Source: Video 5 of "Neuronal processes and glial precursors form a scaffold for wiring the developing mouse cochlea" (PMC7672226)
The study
The authors use time-lapse imaging and three-dimensional reconstruction in the developing mouse cochlea to ask how spiral ganglion neurons (SGNs) grow their peripheral processes out of the ganglion toward the organ of Corti, where the hair cells lie.

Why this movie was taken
It follows individual neurons in region 1 (R1), within 50 µm of the ganglion border, in a cultured cochlear explant from an E14.25 Neurog1-CreERT2; Ai14 mouse embryo. Leaky Cre activity, without tamoxifen, makes a random sparse subset of SGNs express tdTomato; unlabelled neighbours are not visible. Single panel, shown in inverted grey (dark = tdTomato). Some cell bodies sit at the ganglion border; others are further back, out of view. Arrows are added to mark a growth cone. Confocal imaging at 37 °C; the study's stacks were taken every 7-14 min. The clock is hh:mm and reads 04:40 at the end. Scale bar unlabelled in the frame; 10 µm in the matching figure.

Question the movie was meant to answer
How do the processes of individual neurons behave over time in this region, and how do neurons with cell bodies at the border compare with those whose cell bodies are further back?

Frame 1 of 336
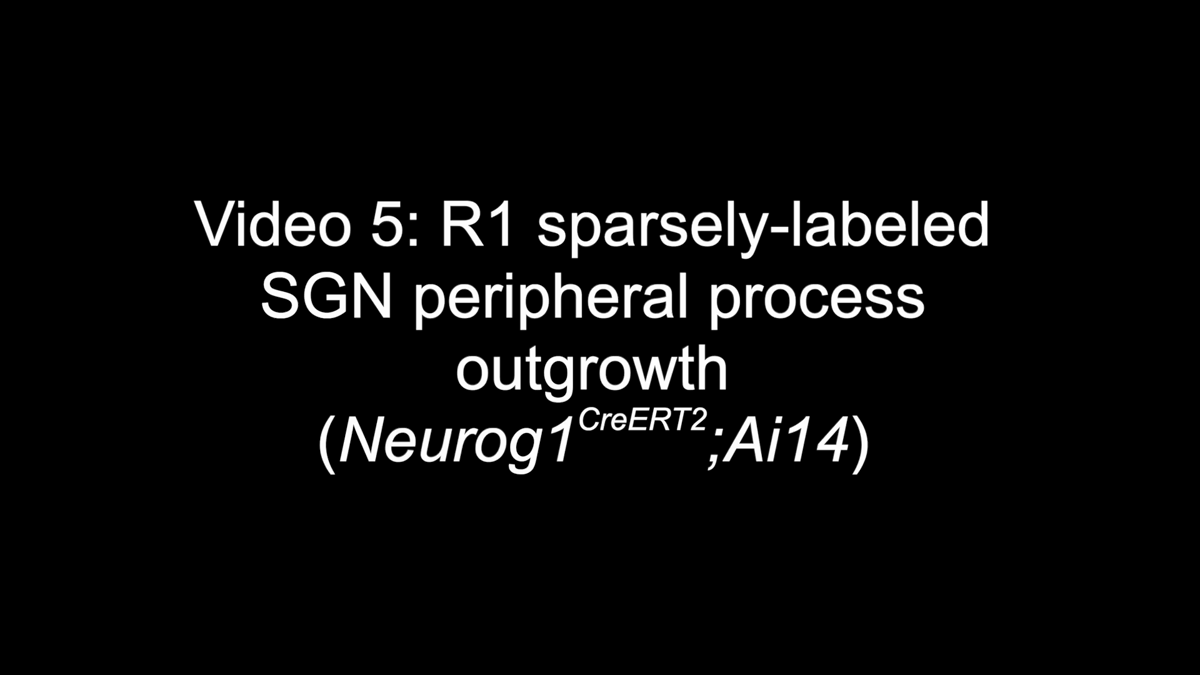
Spiral ganglion neurons are bipolar cells that carry sound information from the cochlea to the brainstem: each sends a central process into the auditory nerve and a peripheral process out to the hair cells of the organ of Corti. Around E14 in the mouse, many of these peripheral processes are still growing. At the tip of each, a growth cone extends and withdraws actin-rich protrusions, while microtubules consolidate the shaft behind it. The path outward runs through mesenchyme containing otic glial precursors and other neurites, any of which could offer adhesion or guidance.

Neurog1 drives the neuronal fate in the otic lineage, so leaky Neurog1-CreERT2 activity permanently switches on tdTomato in a few neurons. Cytosolic tdTomato fills the soma and neurite, letting one process be followed among its unlabelled neighbours, though it cannot show what that process is touching.

The experiment asks whether neurons whose somata sit at the ganglion border, probably with less established neurite scaffold ahead of them, advance differently from neurons further back, whose processes may follow earlier ones. Steadiness, direction and retraction are the behaviours to compare. This frame is only the title card, naming R1 and the genotype, so the state of the neurons cannot yet be judged.

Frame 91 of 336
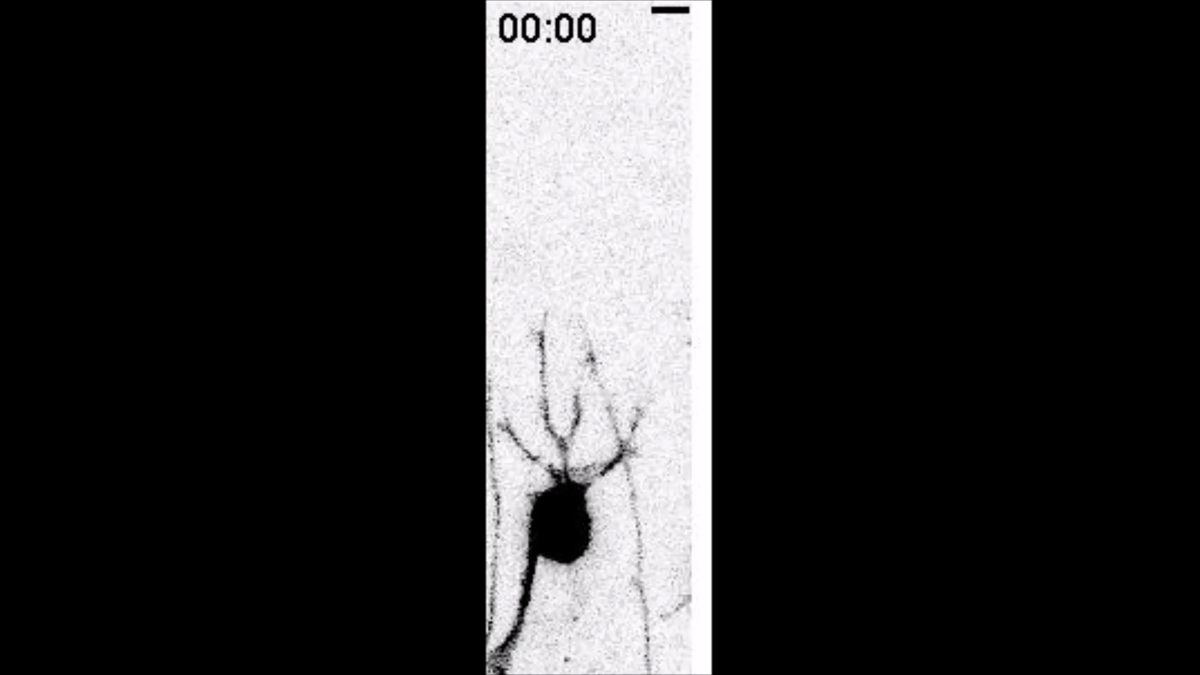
At the start of the recording, the border neuron is already polarised but has not settled on a single peripheral process. One thick process leaves the rear of its soma, probably the central process heading for the brainstem. From the opposite pole several thinner branches fan outward toward the organ of Corti. The longest reaches roughly 45 µm beyond the soma, while others are short and splay sideways. The neuron is probably sampling several paths at once, with actin-driven tips probing and microtubules yet to stabilise one branch over the rest.

A neuron whose soma lies out of view behind looks different: it sends one slender, nearly straight process past the border cell, with a small swelling near its tip that is probably a growth cone. This process crosses or runs close to a side branch of the border neuron, but contact cannot be judged from this projection. Its straightness would fit growth along unlabelled neurites, which remains a guess. One time point cannot show which tips are advancing.

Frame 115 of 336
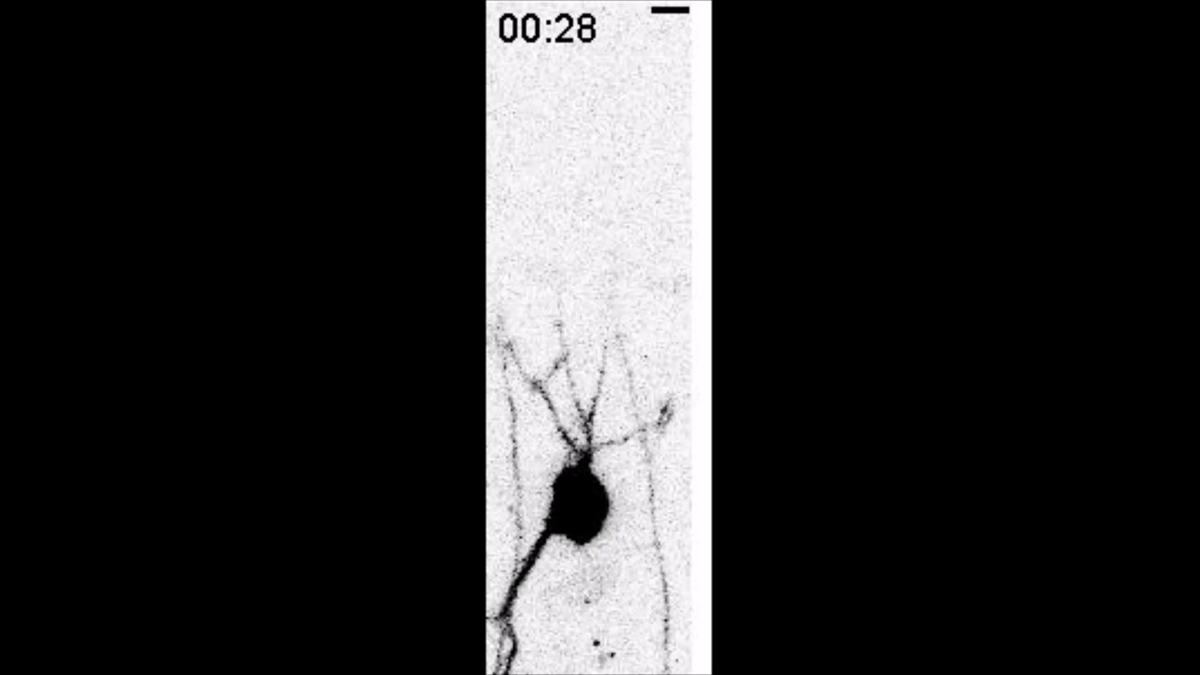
The border neuron is remodelling its whole peripheral fan without yet committing to a leading process. Over 28 minutes, the branch on one flank lengthens by roughly 20 µm, turns forward where it meets or overlaps a straight neurite on that side, and forks, while a short forward branch shoots out, partly withdraws and extends again. The longest branch stays near 40-45 µm. The opposite side branch thins along its shaft but roughly keeps its length and ends in a broader tip, probably a growth cone gathering material. Such rapid reversals suggest actin-based exploration, with microtubules stabilising each branch only briefly.

The soma's front has drawn into a narrower cone from which the branches now arise, perhaps because their common stem is being absorbed. The soma shifts together with neighbouring neurites, so tissue drift explains most of its displacement.

The passing process keeps its straight, unbranched shaft, but its tip is too faint to show an advance. The second slender process, beside the forked branch, is similarly straight. The contrast with the border neuron fits guided growth along existing neurites but does not prove it.

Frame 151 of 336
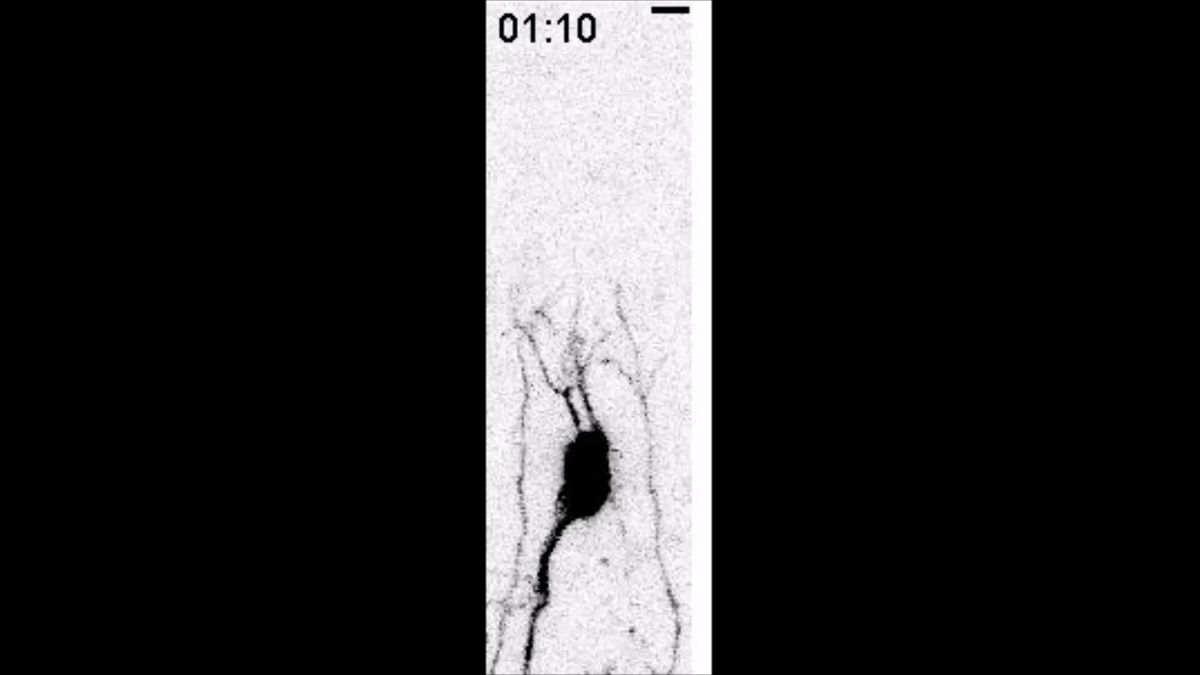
The border neuron is rebuilding the base of its peripheral arbour rather than gaining ground. The fan, which had sprung from almost one point near the soma, is now carried on longer trunks: two thick ones form at 00:35-00:42, appear as a single stem about 13 µm long at 00:56, and lie apart again at 01:03-01:10 as parallel trunks about 10 µm long. The farthest tips stay roughly 35-40 µm ahead. This lengthening weakens my earlier idea that the stem was being absorbed. Cytoplasm and probably microtubules are filling these trunks, which themselves still shift, with exploration continuing at their ends. One forward branch now carries a diffuse, spread tip, plausibly a growth cone.

The side branch loses its swollen tip by 00:35, then bends into a faint arc that meets or crosses the passing process, so contact remains unproven. The soma narrows and elongates along the growth axis and sits several micrometres further forward. This could be early somal translocation, but neighbouring neurites also shift, so drift contributes.

The neurites from neurons further back keep their largely unbranched shafts, bending with the tissue; their faint tips show no reliable sustained advance.

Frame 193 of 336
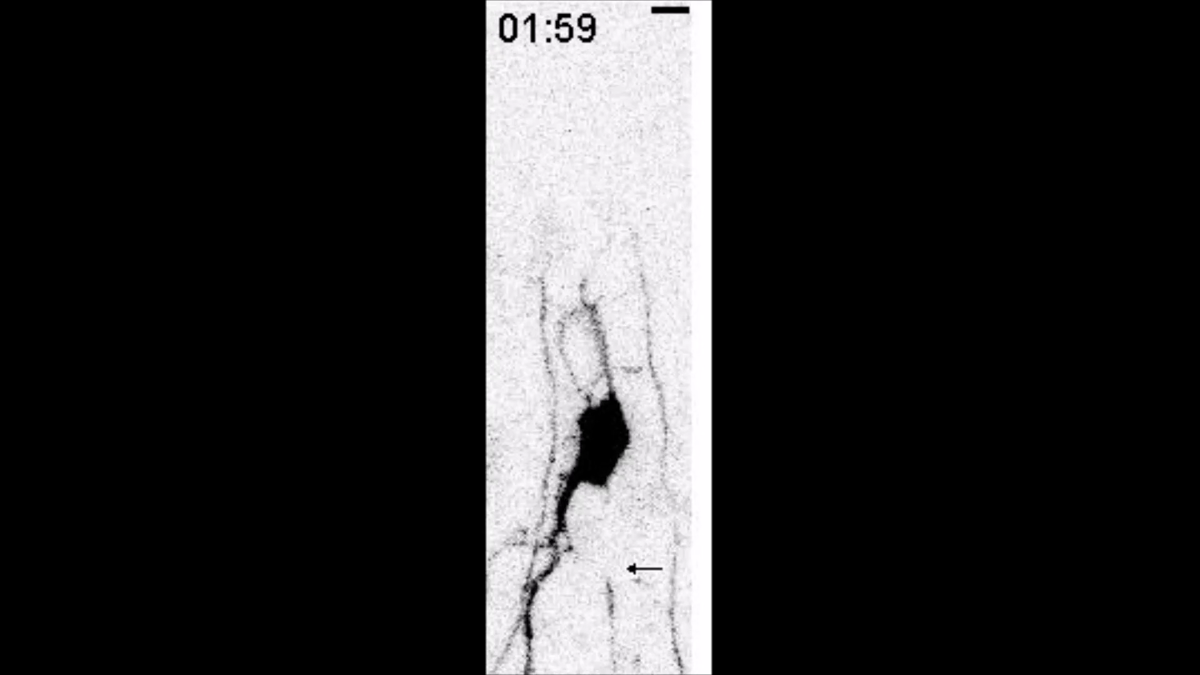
A neuron whose soma lies out of view has sent a new growth cone into R1, giving the first clear advance of a process from behind. The marked tip enters behind the border soma with a branched front at 01:17-01:24, then narrows and moves about 13 µm outward relative to that soma by 01:45, on a nearly straight, sparsely branched shaft. At 01:52 forward movement has stopped and the tip bends aside as a faint arc, reaching toward fine protrusions on the border neuron's central process; by 01:59 the arc is gone and the tip is straight again. This looks like a brief sideways probe that was not consolidated, though contact cannot be judged. Unlabelled neurites probably supply a track for the forward run, with actin traction drawing microtubules along.

The border neuron keeps rearranging. Its paired trunks converge, loop apart and converge again. One branch is now broad and straight while its partner has faded to a thin arc. The longest branch, about 45 µm at 01:31-01:45, falls to roughly 30-35 µm by 01:59, and the side branch breaks down to a faint remnant. Selection of one process may be starting, but net outgrowth is absent.

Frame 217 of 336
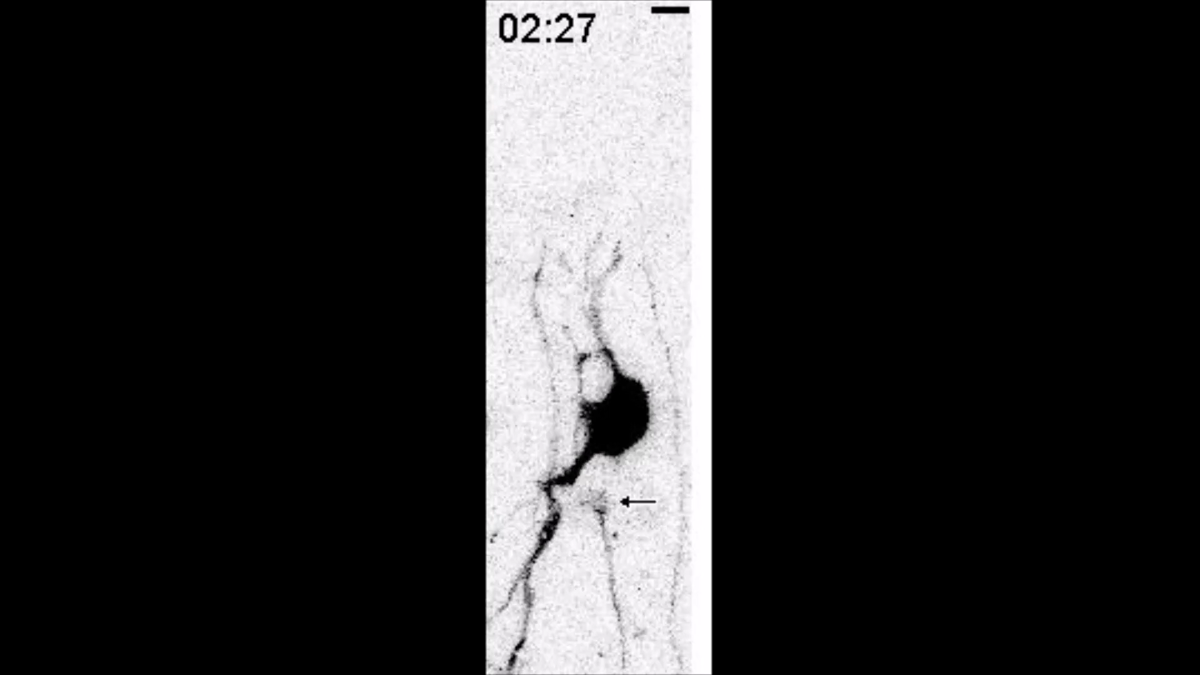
The marked growth cone, from a neuron further back, has resumed its advance, so the earlier stall was a pause. Its tip stays slender and nearly stationary from 01:59 to 02:13, then gains roughly 10 µm on the border neuron by 02:27, after allowing for forward tissue drift. As it advances it broadens into a diffuse fan just behind the border soma, beside that cell's central process. Actin protrusion and renewed adhesion probably drive this burst; spreading could also mean it is sampling a new surface, but contact is unproven.

The border soma rounds, tilts and moves into the base of its thicker trunk: the crossing point of its branches, several micrometres ahead at 02:13, reaches the soma front by 02:27. This suggests some true somal translocation, while the sharply kinked central process may reflect local strain. A small loop now joins flank and trunk, perhaps around an unlabelled cell. The peripheral branches refork, but their farthest tips gain little ground after 02:13, so exploration still outweighs outgrowth.

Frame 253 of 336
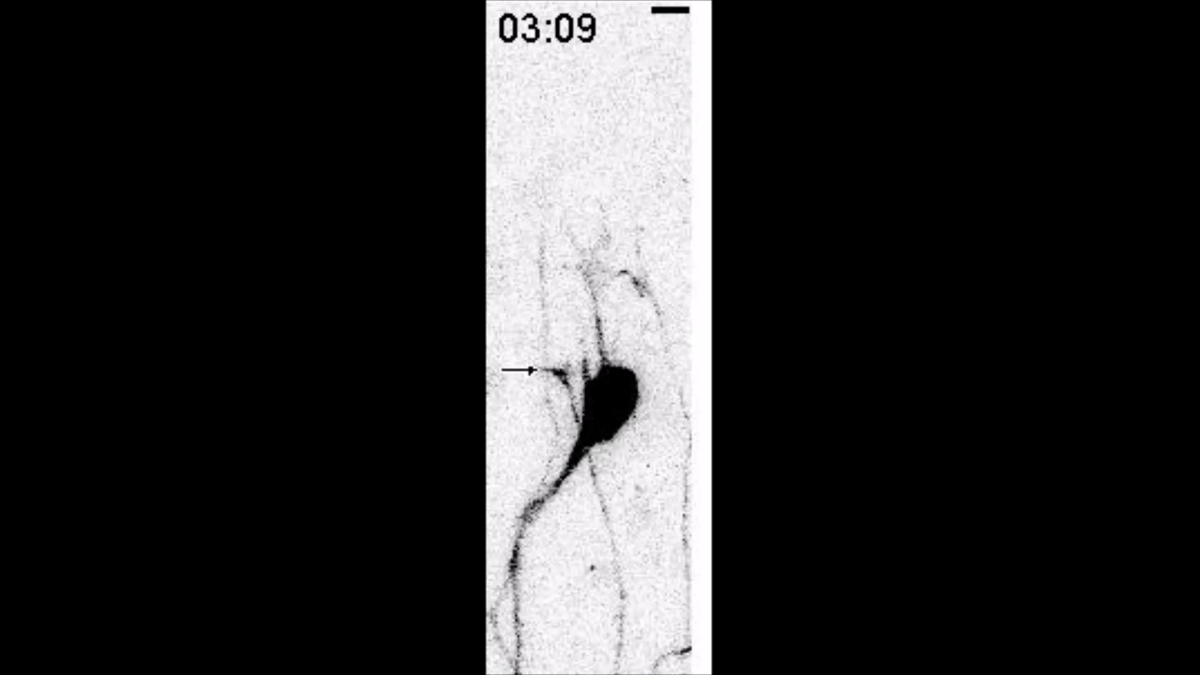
The neuron from further back drives its process past the border soma in one sustained run, then slows and turns. Its marked tip moves from about 22 µm behind the middle of that soma at 02:27 to roughly 5 µm ahead by 02:55, around 1 µm/min. By 03:02-03:09 forward gain has largely stopped, and the cone, now compact and dense, bends away from the soma towards a straight neurite on that flank. The shaft crosses the central process's base and skirts the soma, so both may offer adhesion; overlap in projection and soma glare at 02:41-02:48 leave contact unproven. Microtubules probably followed the tip closely; the turn could be a search for a new track.

The border neuron still gains no lasting ground. Its small flank loop closes by 02:41, but a thin branch still arcs beside the trunk until 02:48, when its reach has shrunk to about 28 µm; only at 02:55 does one main trunk stand alone. That trunk's end curls, and by 03:09 it forks, one branch arching sideways and back, with the reach back to about 37 µm. Pruning of side branches therefore does not yet free the remaining trunk to advance. The soma has little further forward movement, and its central process straightens, fitting relaxation of local strain rather than continued translocation.

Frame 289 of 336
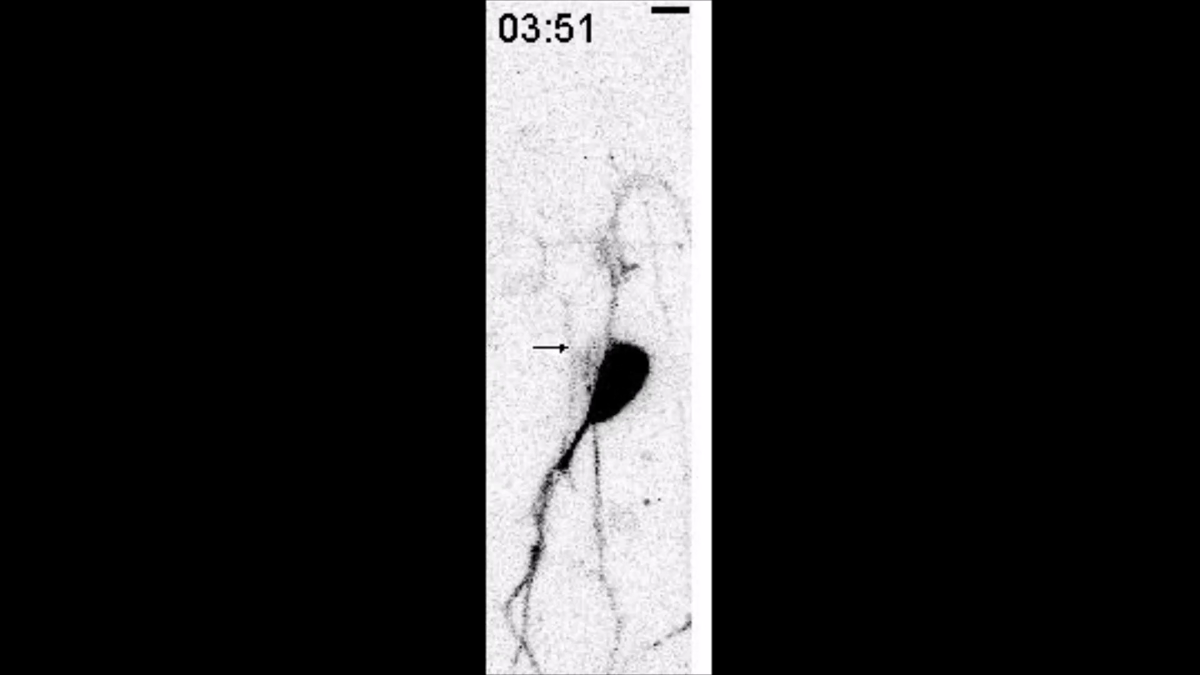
The process from the neuron further back has stalled beside the border soma, and its sideways turn did not become a new route. Its marked cone reaches out as far as the straight neurite on that flank at 03:16, draws back by 03:23, then spreads into a branched fan against the soma by 03:30. As it draws back, that neurite, straight until 03:16, appears to bow and run in to the cone, and by 03:51 it lies several micrometres nearer the soma. This fits adhesion between cone and neurite, with the cone pulling it along, though a projection cannot prove contact. The cone hugs the flank until 03:51 but stays level with the soma front, finally faint and diffuse. Its shaft remains simple and straightens, so the exploration is confined to the tip: actin protrusion probably continues without moving microtubules onward. My contrast of steady followers with wandering border neurons was therefore too simple.

The border neuron swaps branches around a fork about 25 µm ahead of its soma. The sideways branch regrows around 03:37, then shrinks to a stub, while another grows roughly 20 µm forward and arches back. Thin filaments also run almost straight sideways across the fork from 03:16, probably its own lateral branches, though a crossing neurite is possible. The reach rises from about 38 to 46 µm, a modest gain amid branch exchange.

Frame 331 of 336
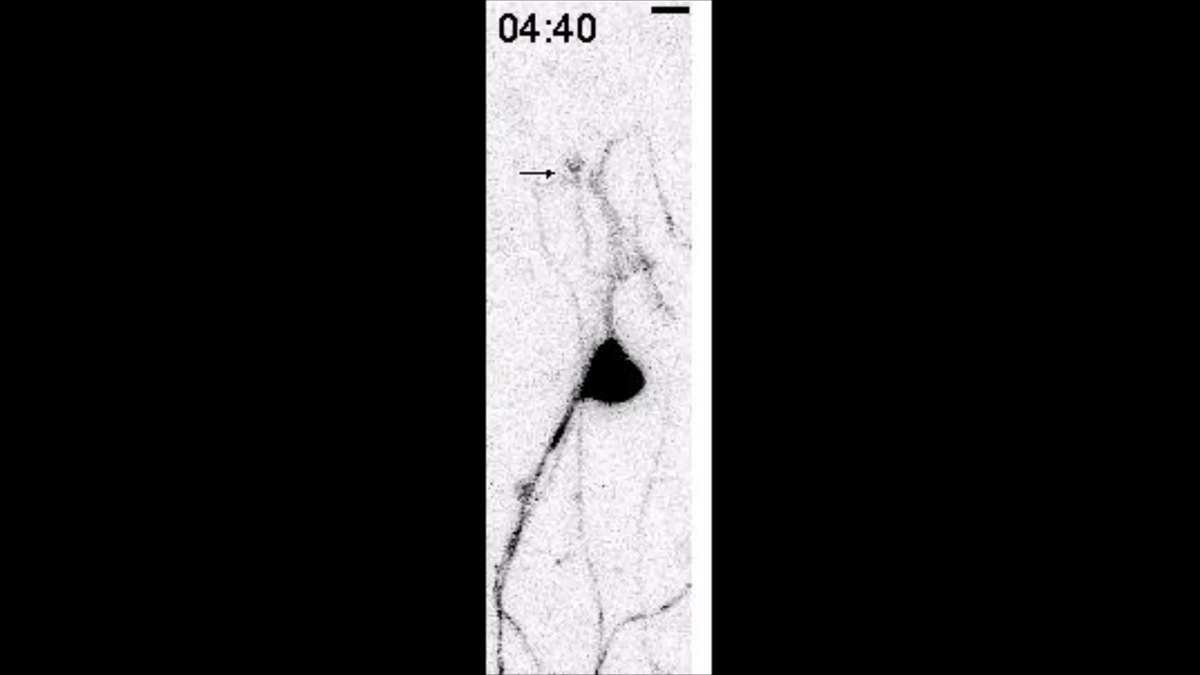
The process from the neuron further back breaks out of its stall and makes a second long run, so the border soma was at most a temporary obstacle. Its marked cone gathers into a compact, spiky tip at 03:58, slims to a spike by 04:05-04:12, then advances almost straight outward to about 45 µm beyond the soma front by 04:40, averaging about 1 µm/min. The cone broadens at 04:19-04:26 without stopping, so spreading here does not mean pausing. A thin, unbranched shaft trails it, probably consolidated by microtubules. It runs beside the border neuron's trunk and overlaps its branches at 04:33; either that trunk or unlabelled neurites could be the track.

The border neuron sends a new tip forward from the crest of its arched branch, while the returning limb of the arch persists. The reach jumps from about 46 to 60 µm between 03:51 and 04:05, again near 1 µm/min, peaks at about 63 µm by 04:19 and falls to about 57 µm as the tip withdraws and the arch remains. It still forks sideways. Its soma rounds into a cone and its central process straightens, without clear translocation. A spiky swelling on the central process moves about 8 µm toward the soma between 03:58 and 04:12, either a side branch or another neuron's cone. The border neuron can thus grow as fast as the process from behind, but only in a short burst that it partly loses.

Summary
Spiral ganglion neurons wire the cochlea by sending a growth cone outward: actin protrusions probe, adhesion supplies grip, and microtubules probably consolidate the path chosen. The movie shows only cell shape, so these mechanisms are inferred. From 00:00 the border neuron held a thick, probably central process at one pole and several peripheral branches at the other. It forked, looped, withdrew and replaced these for nearly four hours, with its reach mostly 30-45 µm beyond the soma. A neuron from further back brought a growth cone into view at about 01:17. It probed sideways at 01:52, paused until 02:13, then ran past the border soma by 02:55 at about 1 µm/min, turned aside at 03:02-03:16, and stalled beside the soma until about 03:51. It then ran to about 45 µm beyond the soma front by 04:40. The border neuron's reach jumped from about 46 to 60 µm between 03:51 and 04:05, peaked near 63 µm and slipped to 57 µm. Its soma moved forward partly through tissue drift.

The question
The movie answers this partly. Border and deeper neurons do differ here: the border neuron keeps a branched arbour that explores and exchanges branches with little net gain (00:28, 01:59, 03:09), whereas the deeper neuron's process stays nearly unbranched behind its tip and covers about 90 µm relative to the border soma between 01:59 and 04:40, alternating runs and pauses. The difference lies in persistence more than top speed, since the border neuron's late burst was as fast but brief. Nor is it absolute, since the deeper neuron's cone also turned, spread and stalled (03:02-03:51). The comparison rests on one border neuron and one clearly tracked follower. Unlabelled neurites and glia are invisible, so the movie cannot show that existing neurites cause the straighter growth.

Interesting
First, the follower averaged about 1 µm/min in both of its 40-minute runs, which would fit a switch between engaged and disengaged states. Confidence is low to moderate: single steps ranged from about 0.5 to 2 µm/min, in one cell. Faster imaging of actin and microtubule tips in many cones would test it.

Second, the follower reached a straight neurite at 03:16, and that neurite then seemed to bow toward it as the cone drew back. Adhesion to that neurite, to the border soma or to unseen glia could have held the cone. It left with a slim tip; in cultured Aplysia neurons, large spread cones likewise pause while small ones can advance (PMC4870373), yet here the cone later broadened while still moving. Confidence is low, because contact is unproven. Two-colour labelling or laser removal of the soma would separate these.

Third, the border neuron's loops and arches may trace unlabelled cells. In a companion movie of this study, labelled processes curve around the bodies of glial precursors. The same glial label here would test it.

Fourth, fine protrusions lie along the border neuron's central process at 01:45-01:59, and a spiky swelling creeps along it from 03:58. They could be its own side branches, or cones of other neurons using it as a track. I cannot tell which; multicolour labelling or single-cell photoactivation could.

